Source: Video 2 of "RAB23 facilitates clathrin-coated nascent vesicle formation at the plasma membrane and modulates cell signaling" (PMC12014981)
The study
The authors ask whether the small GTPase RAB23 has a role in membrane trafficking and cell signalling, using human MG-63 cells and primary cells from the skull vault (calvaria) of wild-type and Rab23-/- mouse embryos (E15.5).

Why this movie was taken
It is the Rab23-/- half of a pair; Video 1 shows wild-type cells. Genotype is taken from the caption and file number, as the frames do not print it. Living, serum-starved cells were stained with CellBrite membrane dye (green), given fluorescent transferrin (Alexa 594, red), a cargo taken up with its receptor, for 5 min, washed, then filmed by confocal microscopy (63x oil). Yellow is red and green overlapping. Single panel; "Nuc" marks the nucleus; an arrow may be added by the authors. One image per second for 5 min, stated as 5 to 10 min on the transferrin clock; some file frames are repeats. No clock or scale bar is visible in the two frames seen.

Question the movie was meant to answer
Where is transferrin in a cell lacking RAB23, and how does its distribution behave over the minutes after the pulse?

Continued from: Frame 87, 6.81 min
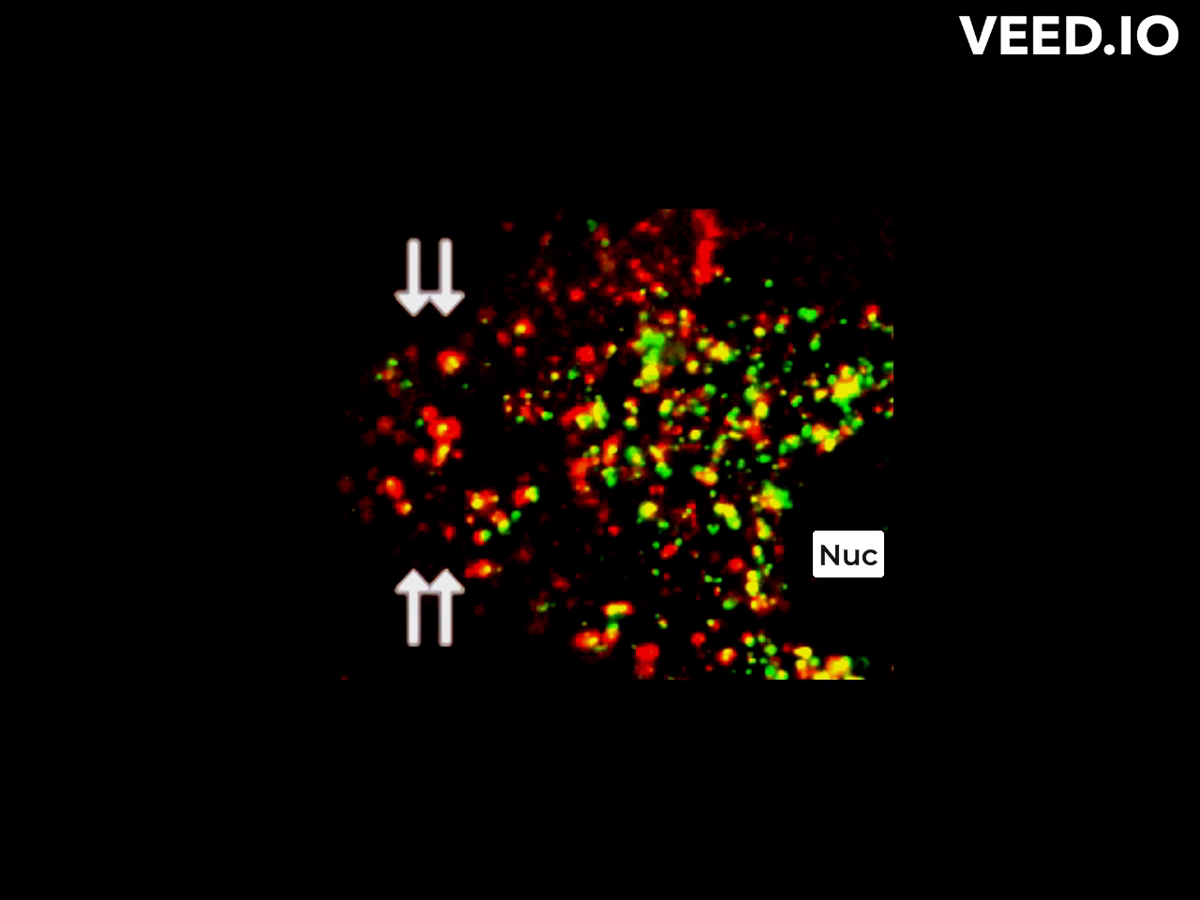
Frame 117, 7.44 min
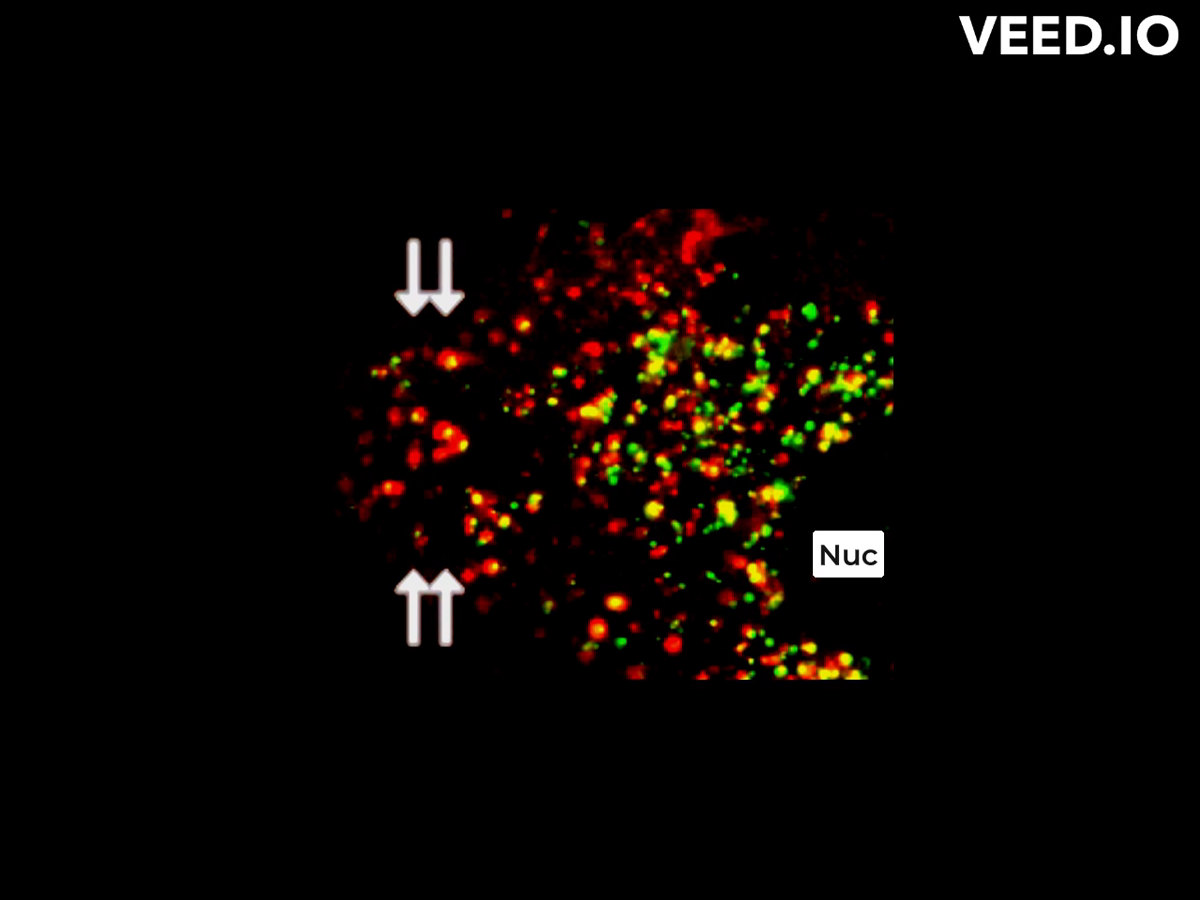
The mutant cell keeps its peripheral transferrin endosomes in place and reshapes them there. The cluster between the authors' arrows stays joined for nearly 40 seconds but changes from a lobed clump into a hook, with other transferrin puncta still separate on its outer side. Persistence with visible lobes supports tethering, although partial fusion could give this shape. Just above, a double-positive endosome extends a transferrin-rich tail toward the interior from about 7.02 min. In other cells, recycling receptors leave early endosomes in tubules; this could be one, or merely an adjoining endosome.

Near the lower edge, an elongated double-positive compartment loses its CellBrite-rich neighbour and, between 7.02 and 7.12 min, rounds up. Midway to the nucleus, transferrin increasingly overlaps a CellBrite-rich compartment, by fusion or stacking, while the large cluster above the nucleus holds until about 7.23 min, then loosens.

Contacts therefore continue to form and dissolve without RAB23, still without clear net inward transfer.

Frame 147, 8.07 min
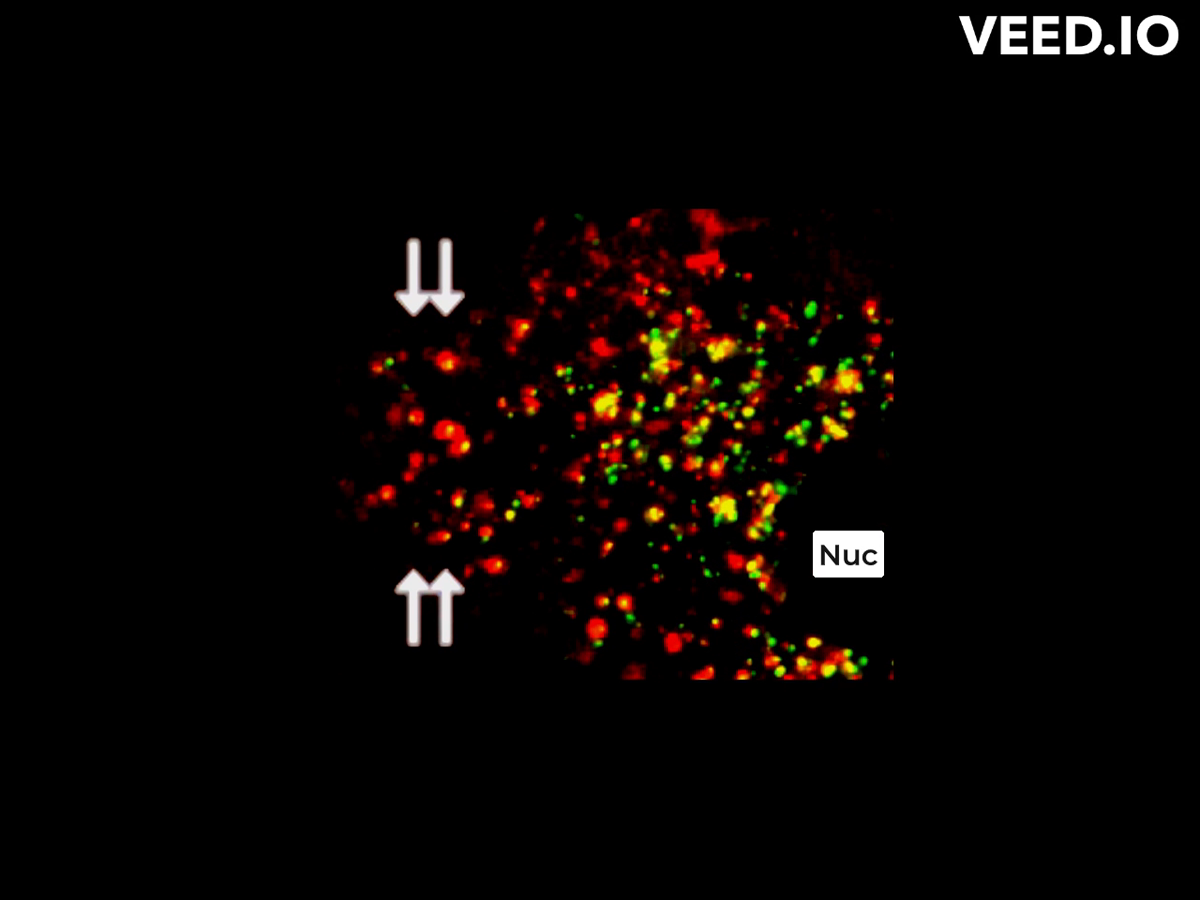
The mutant cell's endosomes are slowing down while they still divide, dock and regroup. Transferrin puncta now step about 40 per cent less between images than in the first minute of filming, and fewer make long moves. Falling signal alone should not cause this, because dimming does not shorten steps. Less motor pulling, tighter tethering or stress from the imaging light could each do so.

Near the lower edge, the double-positive compartment that had rounded up becomes two-lobed by about 7.6 min and has parted into two puncta by about 7.8 min, both with transferrin. Stretching before separation fits endosome fission, although two docked endosomes sliding apart would look the same.

Between the authors' arrows, the hooked cluster closes into a compact, lobed body that stays peripheral, extending this contact beyond a minute and strengthening the case for tethering. Just above, the transferrin-rich tail has largely gone by the end without a carrier seen to detach, so the recycling-tubule idea gains no support. At the lower end of the peripheral zone, by contrast, the earlier outward mover keeps a separate transferrin punctum on its outer side, joined by a faint bridge. The group between them spreads into separate puncta by about 7.65 min.

Peripheral transferrin still shows no clear bulk move inward.

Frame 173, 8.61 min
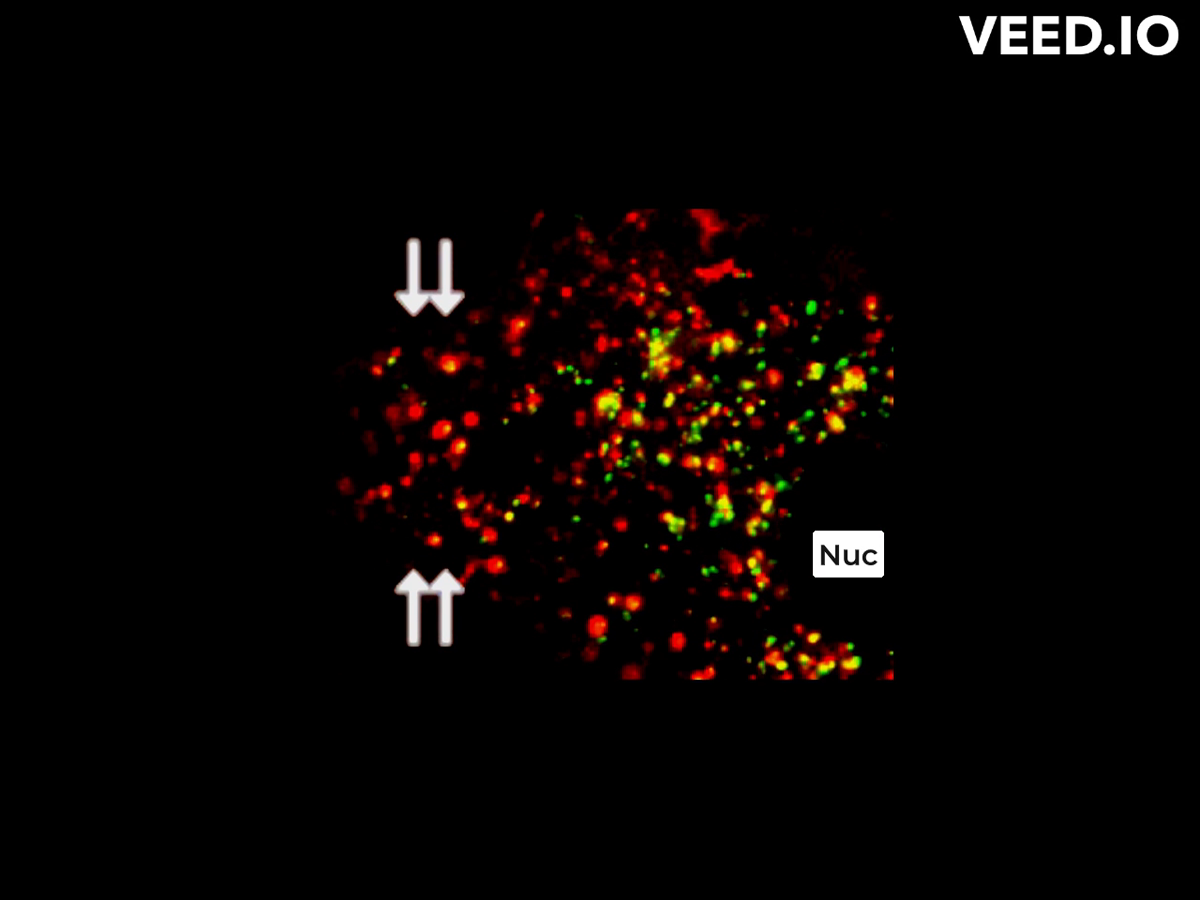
The mutant cell pulls apart its longest-lived peripheral contact, leaving the endosomes where they were. The compact body between the authors' arrows opens by about 8.15 min into three transferrin-bearing puncta, which stay close but separate to the end. After more than a minute together, this favours reversible tethering over complete fusion. Brief fusion followed by fission remains possible: in other cells, kiss-and-run contacts at sorting endosomes pass cargo and support transferrin recycling [PMC9359993].

Near the lower edge, the two puncta I read as possible fission products come back into contact by about 8.15 min, so docked endosomes sliding past one another now seem at least as likely. Midway to the nucleus, a double-positive compartment takes one quick step inward by about 8.22 min, stops, and holds roughly a quarter less transferrin with little change in CellBrite. Some cargo may have been sorted away, or an overlapping endosome left behind. At the lower end of the peripheral zone, the transferrin punctum already bridged to the earlier outward mover lengthens outward into a continuous tail by about 8.35 min. This could be a recycling tubule, but its origin as a neighbouring punctum fits a row of adjoining endosomes as well.

Peripheral transferrin still shows no clear bulk move inward.

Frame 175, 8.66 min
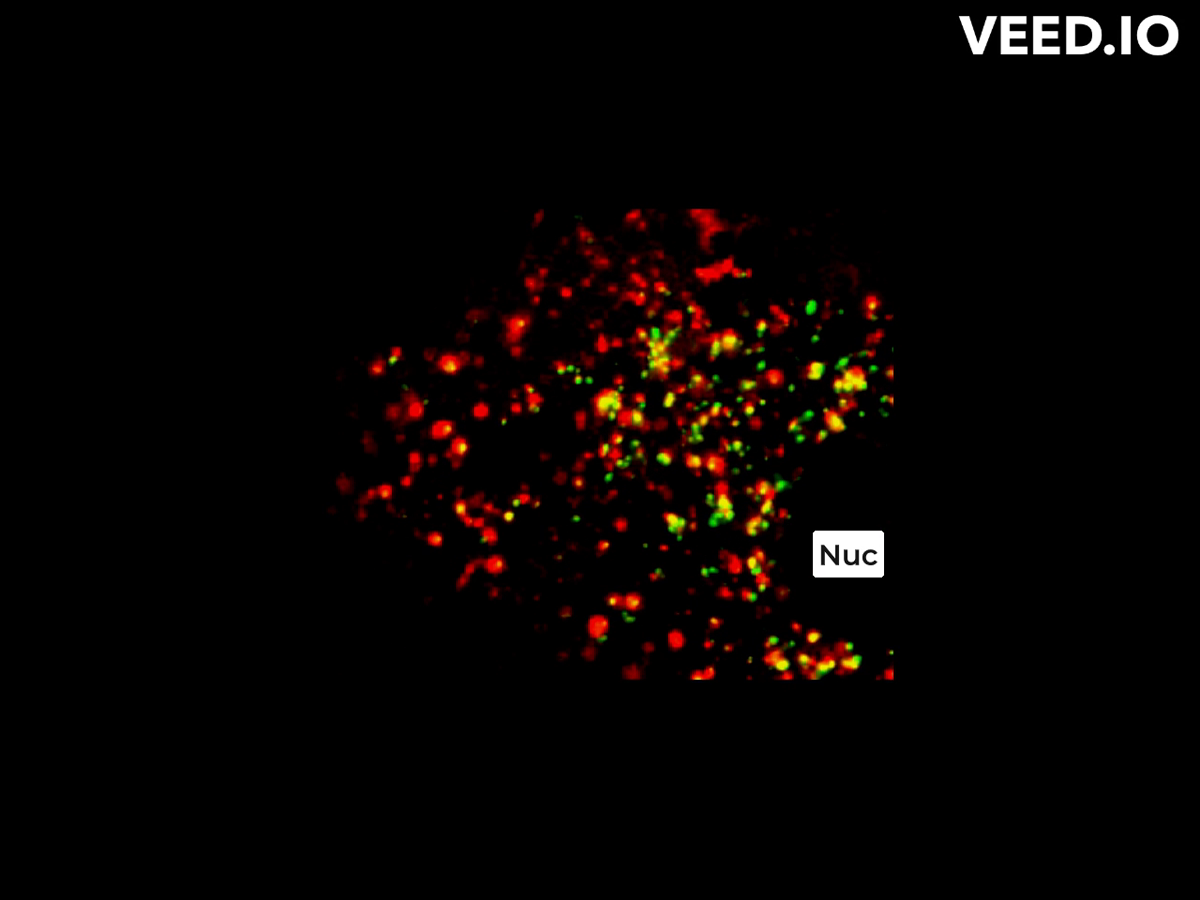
The mutant cell moves one of the three endosomes released from the peripheral cluster a short step away from the other two and slightly toward the cell interior, while its former partners hardly move. Their separation is therefore widening, which fits released tethering followed by independent movement. A brief motor pull or local diffusion could produce this; a single displacement cannot distinguish them, and it is too small to count as transport to the nucleus.

At the lower end of the peripheral zone, the endosome keeps its curved transferrin tail, now traceable outward to its tip because the authors' arrows are gone. The continuous tail has lasted about 20 seconds, and the bridged punctum it grew from has been there for about a minute, all without visible detachment. It could be a stable recycling tubule, but such a history rather favours a row of adjoining endosomes. Elsewhere, the juxtanuclear compartments largely hold their places. Without RAB23, transferrin remains prominent at the periphery, and this brief interval shows no net redistribution.

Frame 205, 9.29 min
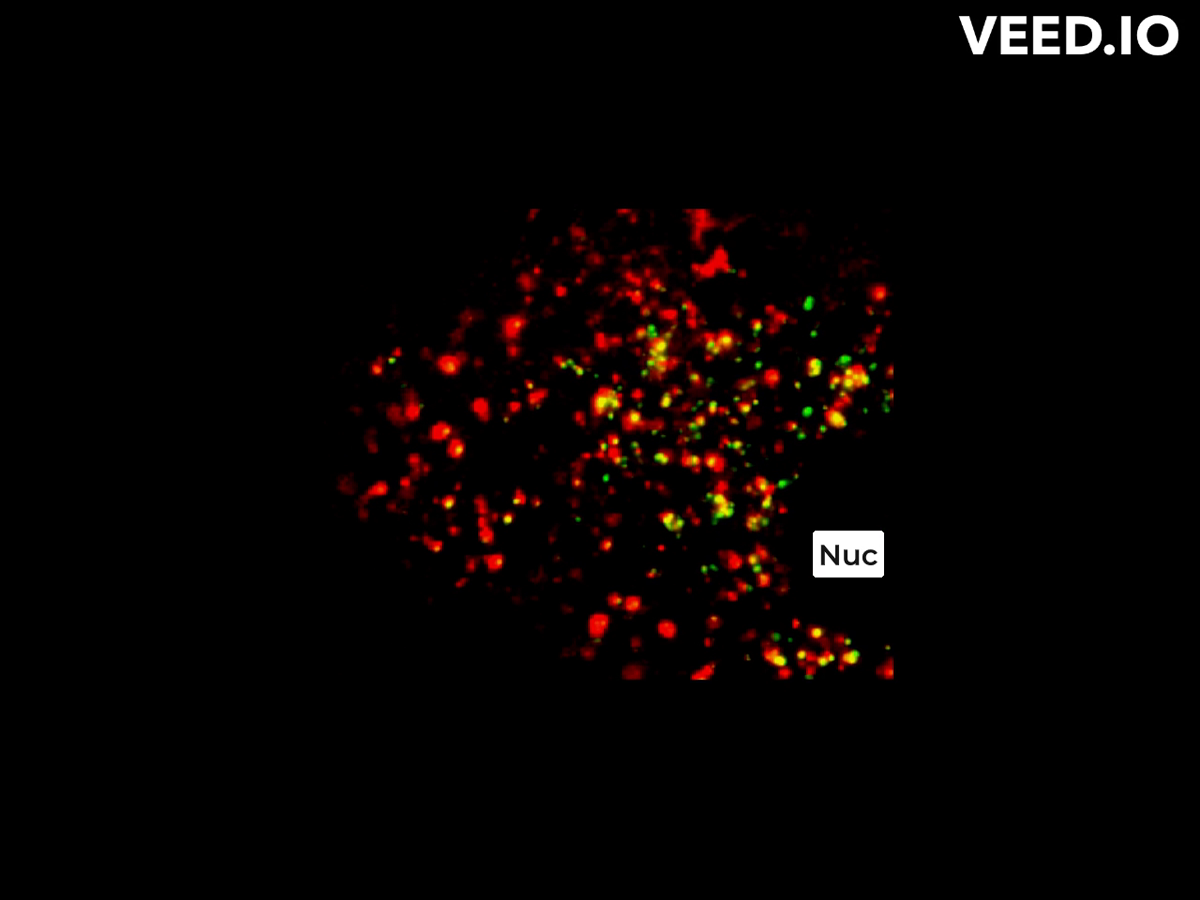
The mutant cell resolves its longest peripheral transferrin tail into separate pieces, while the rest of its endosomes become quieter still. The curved tail at the lower end of the peripheral zone is beaded by about 8.8 min, and its outer end is a separate punctum by about 8.9 min. The inner bead remains beside the main endosome, faintly bridged to it, as it was before the tail formed. That makes adjoining endosomes moving apart somewhat more likely than fission of a recycling tubule, though the outer piece could still be a fission product. Neither piece is seen to reach the surface.

Just above, a double-positive endosome parts from the chain and steps slightly outward, while its transferrin-rich neighbours draw into a short row by about 9.0 min and largely keep it. Elsewhere most transferrin puncta now shift very little between images, roughly half the step of the first minute. The juxtanuclear clusters mostly hold their territory. CellBrite weakens, probably through bleaching, although focus change or dye loss could add to it.

More than four minutes into filming, the cell lacking RAB23 still retains peripheral transferrin, without clear bulk inward transfer.

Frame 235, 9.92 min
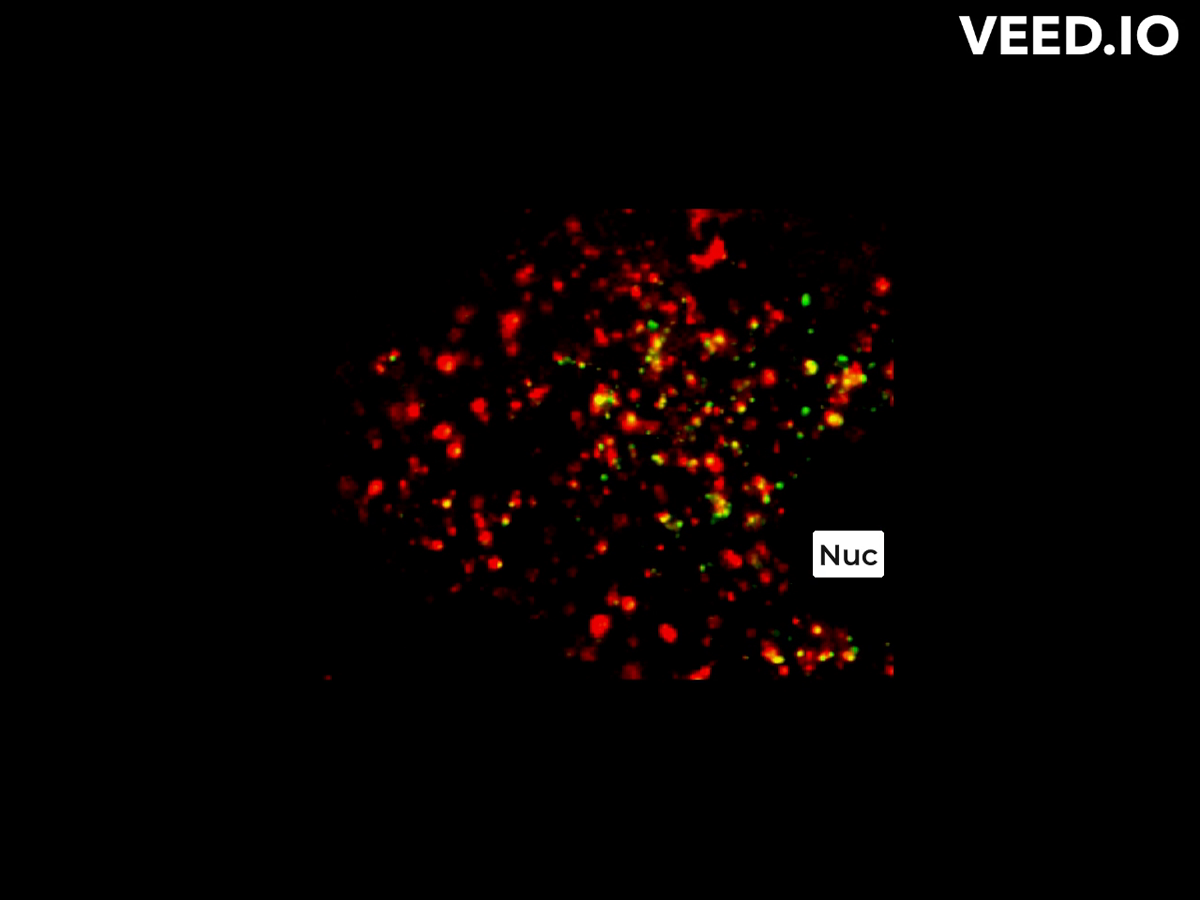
The mutant cell ends this stretch nearly at rest, with much of its transferrin still peripheral. Transferrin puncta now step less than half as far between images as in the first minute, and long moves are rare. Reduced motor activity, firmer tethering and imaging stress are all possible causes; the movie does not separate them.

Midway to the nucleus, the double-positive compartment that stepped inward earlier lengthens gradually and keeps two lobes, while the overlap between them dims. Two docked endosomes easing apart, early fission or fading dye could all look like this, and no separation is seen. Nearer the nucleus, the round double-positive compartments keep their shape.

At the lower peripheral end, the outer piece of the former tail creeps slightly further outward, while the inner piece stays beside the main endosome. That shows they now move independently, but neither arrives at the surface. CellBrite continues to weaken, most simply through bleaching.

Over nearly five minutes, endosomes move and make reversible contacts without RAB23, but this activity runs down, and transferrin shows no bulk move inward. One cell cannot tell whether that is delayed transport.

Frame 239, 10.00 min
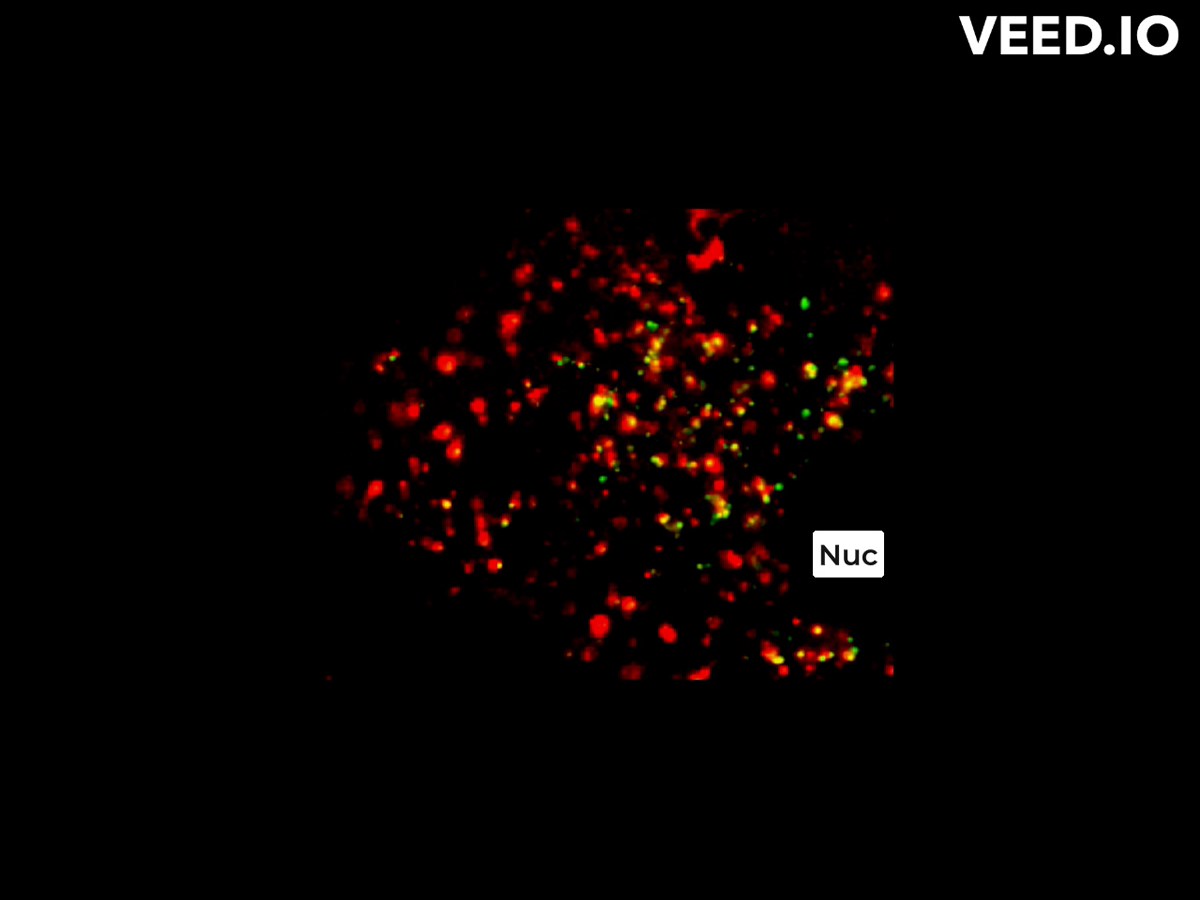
The mutant cell makes only small, local adjustments in these last five seconds, and most endosomes hold their positions, in keeping with the slowing seen since the first minute. In the peripheral zone, neighbouring transferrin puncta close up into a short column, and another nearer the cell edge becomes more elongated. Renewed docking or a brief motor pull could explain either, but one step cannot separate these from random jostling. Near the nucleus, double-positive compartments keep nearly the same size, with slight shifts between their transferrin and CellBrite signals that turning or focus could produce.

The movie therefore closes with transferrin still spread from periphery to juxtanuclear region. Its mean distance from the nucleus is no smaller than at the start, and the peripheral share of the signal is about two fifths at both ends. In the paired wild-type cell that share falls from about 46 to 37 per cent over the same five minutes. This pair is therefore compatible with slowed inward transport when RAB23 is missing, although balanced two-way traffic would look the same, and with one cell of each genotype it could be ordinary variation.

